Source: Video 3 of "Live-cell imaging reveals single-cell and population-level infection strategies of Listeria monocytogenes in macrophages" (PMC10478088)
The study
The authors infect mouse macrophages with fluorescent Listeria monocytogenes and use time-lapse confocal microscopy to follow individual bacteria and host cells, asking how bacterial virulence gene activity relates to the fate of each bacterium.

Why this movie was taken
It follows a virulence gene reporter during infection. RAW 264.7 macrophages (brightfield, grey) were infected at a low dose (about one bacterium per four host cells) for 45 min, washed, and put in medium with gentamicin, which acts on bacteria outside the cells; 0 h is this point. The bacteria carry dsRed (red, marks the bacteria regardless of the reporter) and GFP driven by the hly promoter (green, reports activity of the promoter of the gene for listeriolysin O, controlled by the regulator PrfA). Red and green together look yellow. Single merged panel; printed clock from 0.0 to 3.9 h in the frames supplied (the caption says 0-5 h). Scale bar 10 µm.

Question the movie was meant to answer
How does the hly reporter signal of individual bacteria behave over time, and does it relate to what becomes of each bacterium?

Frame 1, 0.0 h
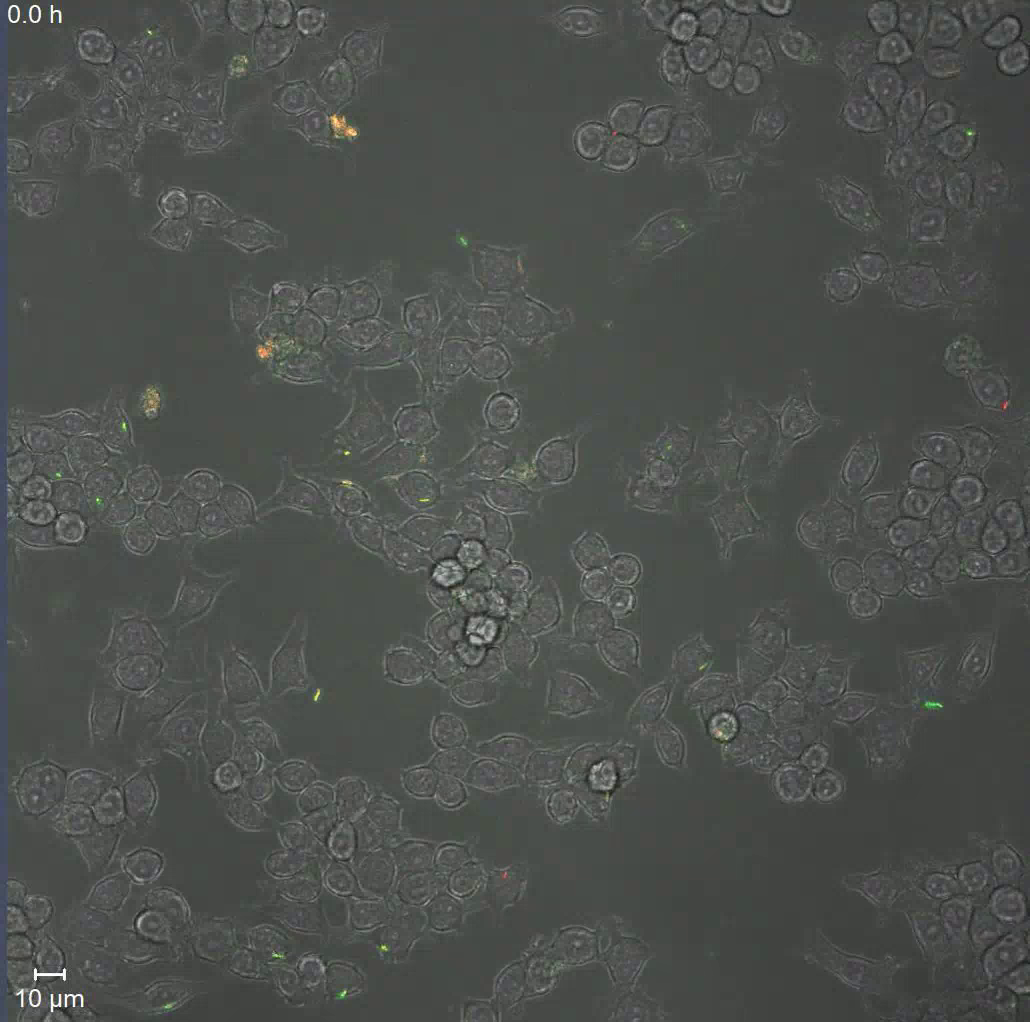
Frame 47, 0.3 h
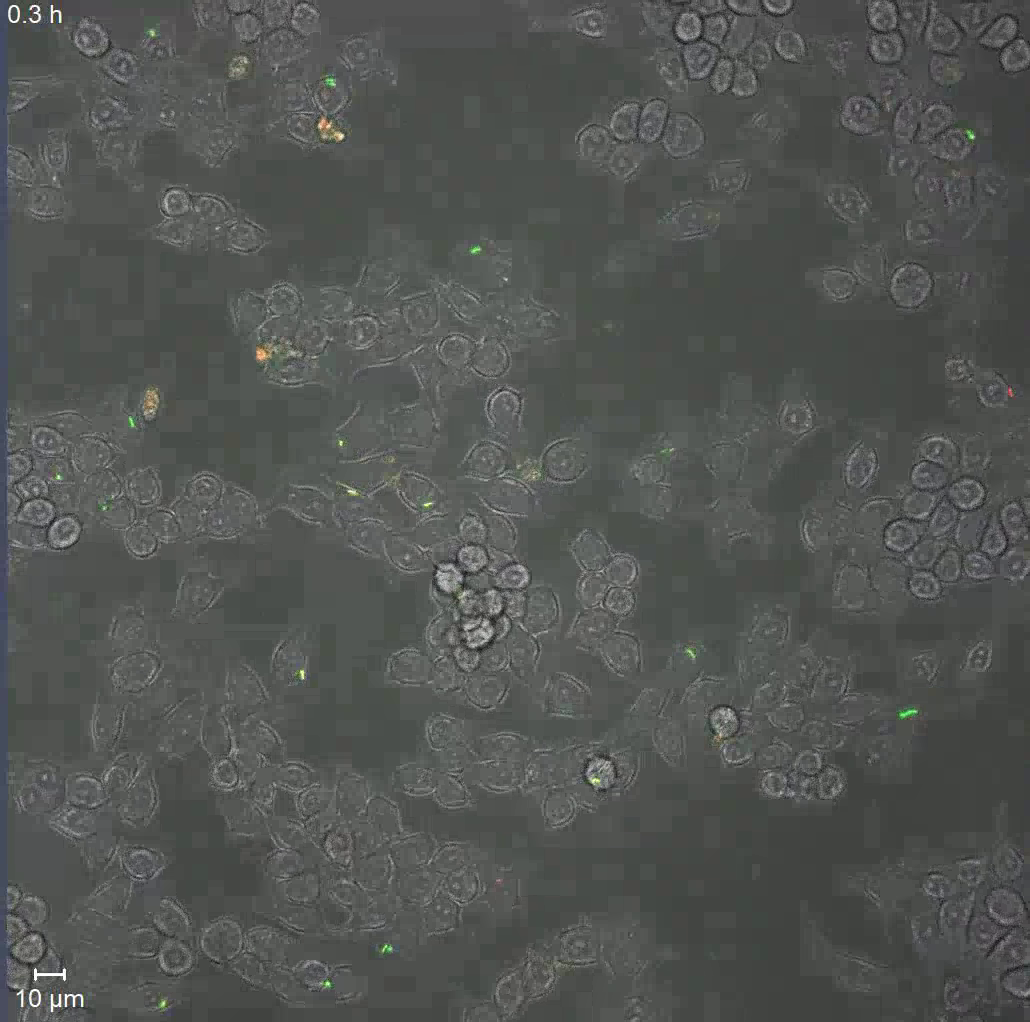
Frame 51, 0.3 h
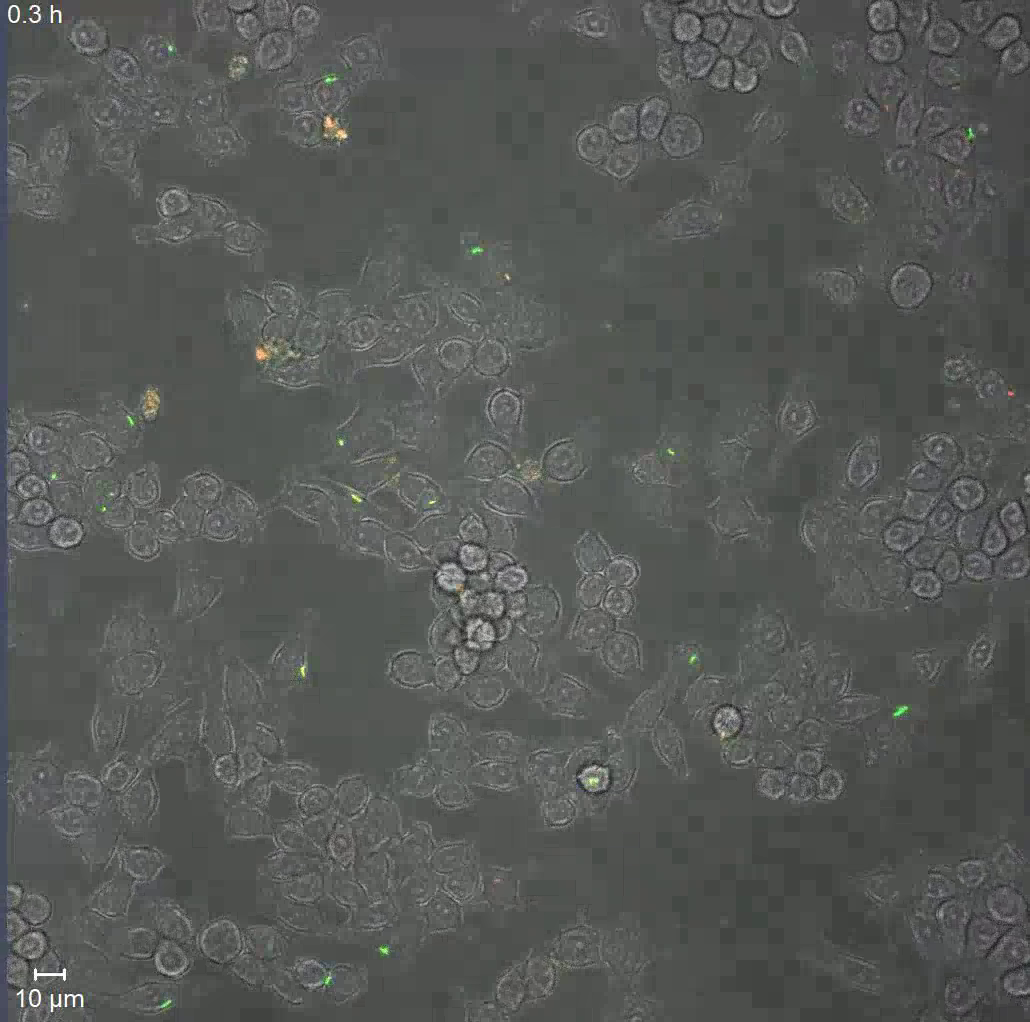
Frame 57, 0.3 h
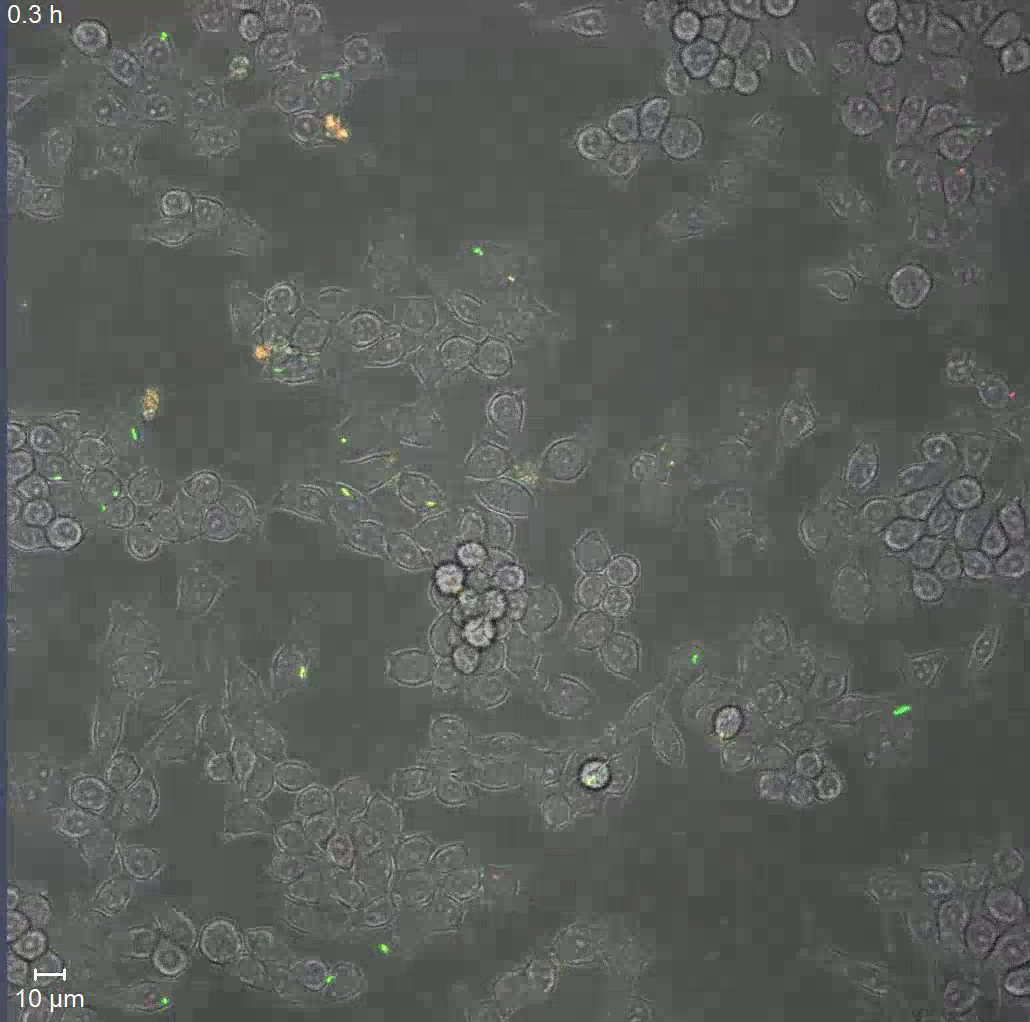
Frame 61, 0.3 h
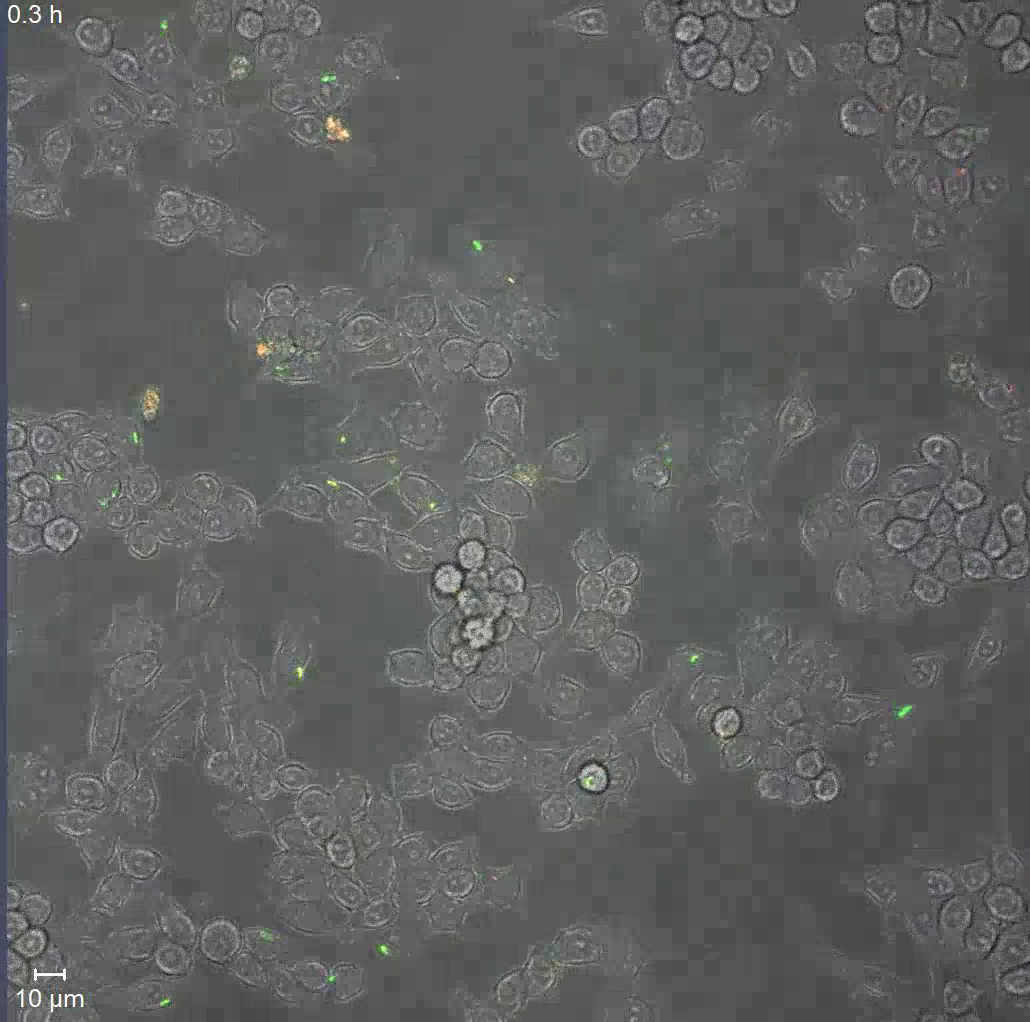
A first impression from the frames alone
The GFP/dsRed balance may partly report growth, not only hly promoter activity. Seen: bacteria in the expanding foci look almost purely GFP, while most single, non-expanding bacteria in the central group keep a mixed or dsRed-weighted signal. Established: dsRed variants mature more slowly than GFP, some over hours, and fast division dilutes immature or old protein. Inference: a dividing bacterium could look GFP-dominated, and a stalled one could collect mature dsRed, without any difference in hly transcription. The reporter-fate link would then be partly built into the marker pair. The GFP-bright, non-growing rod in the right-hand gap shows that growth is not the whole explanation. The notes treat dsRed as a neutral marker and do not consider this.

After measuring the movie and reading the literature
Growth does not clearly explain greener Listeria
Growing Listeria groups look greener than some stalled bacteria, but red marker fell clearly more than background fading in only one of the three growing groups measured, some stalled bacteria lost as much red, and the paper's fate comparison used the green signal alone.

The test that would decide this, a strain with both proteins under one promoter or a faster red marker, is not among the movies. What follows is about whether these movies show the effect, not whether it can exist.

The reader saw that growing Listeria foci look nearly pure green while single bacteria keep red. This is partly there. Late red/green is about 0.1-0.14 in the three growing groups and 0.3-0.9 in 4 of 4 long-tracked central bacteria. But 3 of 3 other non-growing bacteria followed for long are about as green (0.04-0.22), and the most orange objects look like debris.

If division dilutes dsRed, red per bacterium should fall in growing foci. It fell clearly more than debris in 1 of 3 foci here: 3.1-fold in the lower-central one, which exceeds its green gain of 1.36-fold and is the strongest evidence for the reader. It fell 1.5-fold, close to debris, in the top-left group and stayed flat in the upper-right. Even in the lower-central focus, green doubled by 2.2 h without a fall in peak red, although stacking may hide a loss. In Video 2, two of two foci kept their ratio through later growth, but founder red dipped before green rose, which counts against me. A growing dsRed-only focus in Video 4 stayed bright, yet crowded red objects had lower red sums than isolated ones.

If stalling lets mature red collect, red should rise in non-growing bacteria. Among 22 non-expanding tracks, peak red fell in 10, stayed flat in 7 and rose in 5. Some lost about threefold without growing, as much as the lower-central focus. Growth therefore does not separate losers from keepers of red.

The larger claim, that the reporter-fate link is partly built into the marker pair, does not fit how the paper measured it: Fig 2 plots GFP alone, and dilution alone would lower GFP in dividing bacteria (inference). Whether dsRed affects which bacteria are found and scored is untested.

What survives is a caution: dsRed is on a plasmid and GFP in the chromosome, starting red differs about threefold, and one bright green rod shows none. Yellow or green in the merged movie is not a calibrated activity ratio. The principle that slow DsRed reports division is known (PMC8291646).

Verdict: an ordinary result; GFP induction as in the source paper, with uneven and fading red, about 60%. Growth dilution contributing in some foci, about 40%; these overlap. Limits: merged compressed video, clipped green, three foci, track identities not checked one by one.

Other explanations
1. dsRed growth dilution or slow maturation. For: lower-central 3.1-fold red loss, Video 2 founder dip, lower red sums in crowded Video 4 objects, 5 of 22 stalled tracks with rising peak red. DsRed-Express2, a relative of the marker, matures with a half-time of 0.7 h. Against: flat red in upper-right, no R/G fall in the later growth of 2 of 2 Video 2 foci, a bright growing focus in Video 4, and 17 of 22 stalled tracks without a gain. As a contributor in some foci 40%; as the main cause 12%.
2. Bleaching, focus or display drift. For: debris and GFP-off bacteria fade. Cannot explain rising GFP. As a contributor 80%.
3. Different plasmid dose: dsRed is on pJEBAN6, GFP in the chromosome. For: a GFP-bright rod without red, founders differing about 3-fold in red. Against widespread loss: over 90% of cells keep the plasmid for 40 generations without selection, strain ScottA in broth. For starting differences 50%.
4. Clipping, halo and stacking. Clipping hides GFP rise; halo lowers mean red; stacked bacteria raise peak red. Certain to some degree, size unknown.

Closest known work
Nearest opened: PMC10478088 (source) for the observation: replicators have higher GFP; it does not analyse dsRed. PMC8291646 (opened in passages) for the principle: slow-folding DsRed42 accumulates when division stops, read as DsRed/GFP; different bacterium, slower protein, intended use. PMC1599739 (opened in passages): pJEBAN6 origin and stability in Listeria. PMC2678115 (opened in passages): DsRed-Express2 maturation 0.7 h. PMC11263170 (opened in passages): later paper of the same group with the same marker; 'maturation' search gave no discussion. PMC2377270, PMC3796512: search abstracts only. Left as new: only the unpublished-looking fact that dsRed itself is uneven and falls in some bacteria here, a marker caution rather than a finding.

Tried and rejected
My first claim that stalled bacteria do not collect red rested on a few long tracks; counting 22 tracks gave 5 with rising peak red, so it is withdrawn as a general statement. The claim that the shift is mainly a GFP rise is narrowed: true of the lower-central focus only to 2.2 h. Mean red per area was dropped as the main measure because green halo enlarges the mask. The right-gap rod's track was mislinked in a check and is not used. Video 4 crowding may include autofluorescent specks, and its clock jumps from 1.5 h (frame 30) to 4.0 h (frame 45). Peak red in compact foci may be raised by stacking.

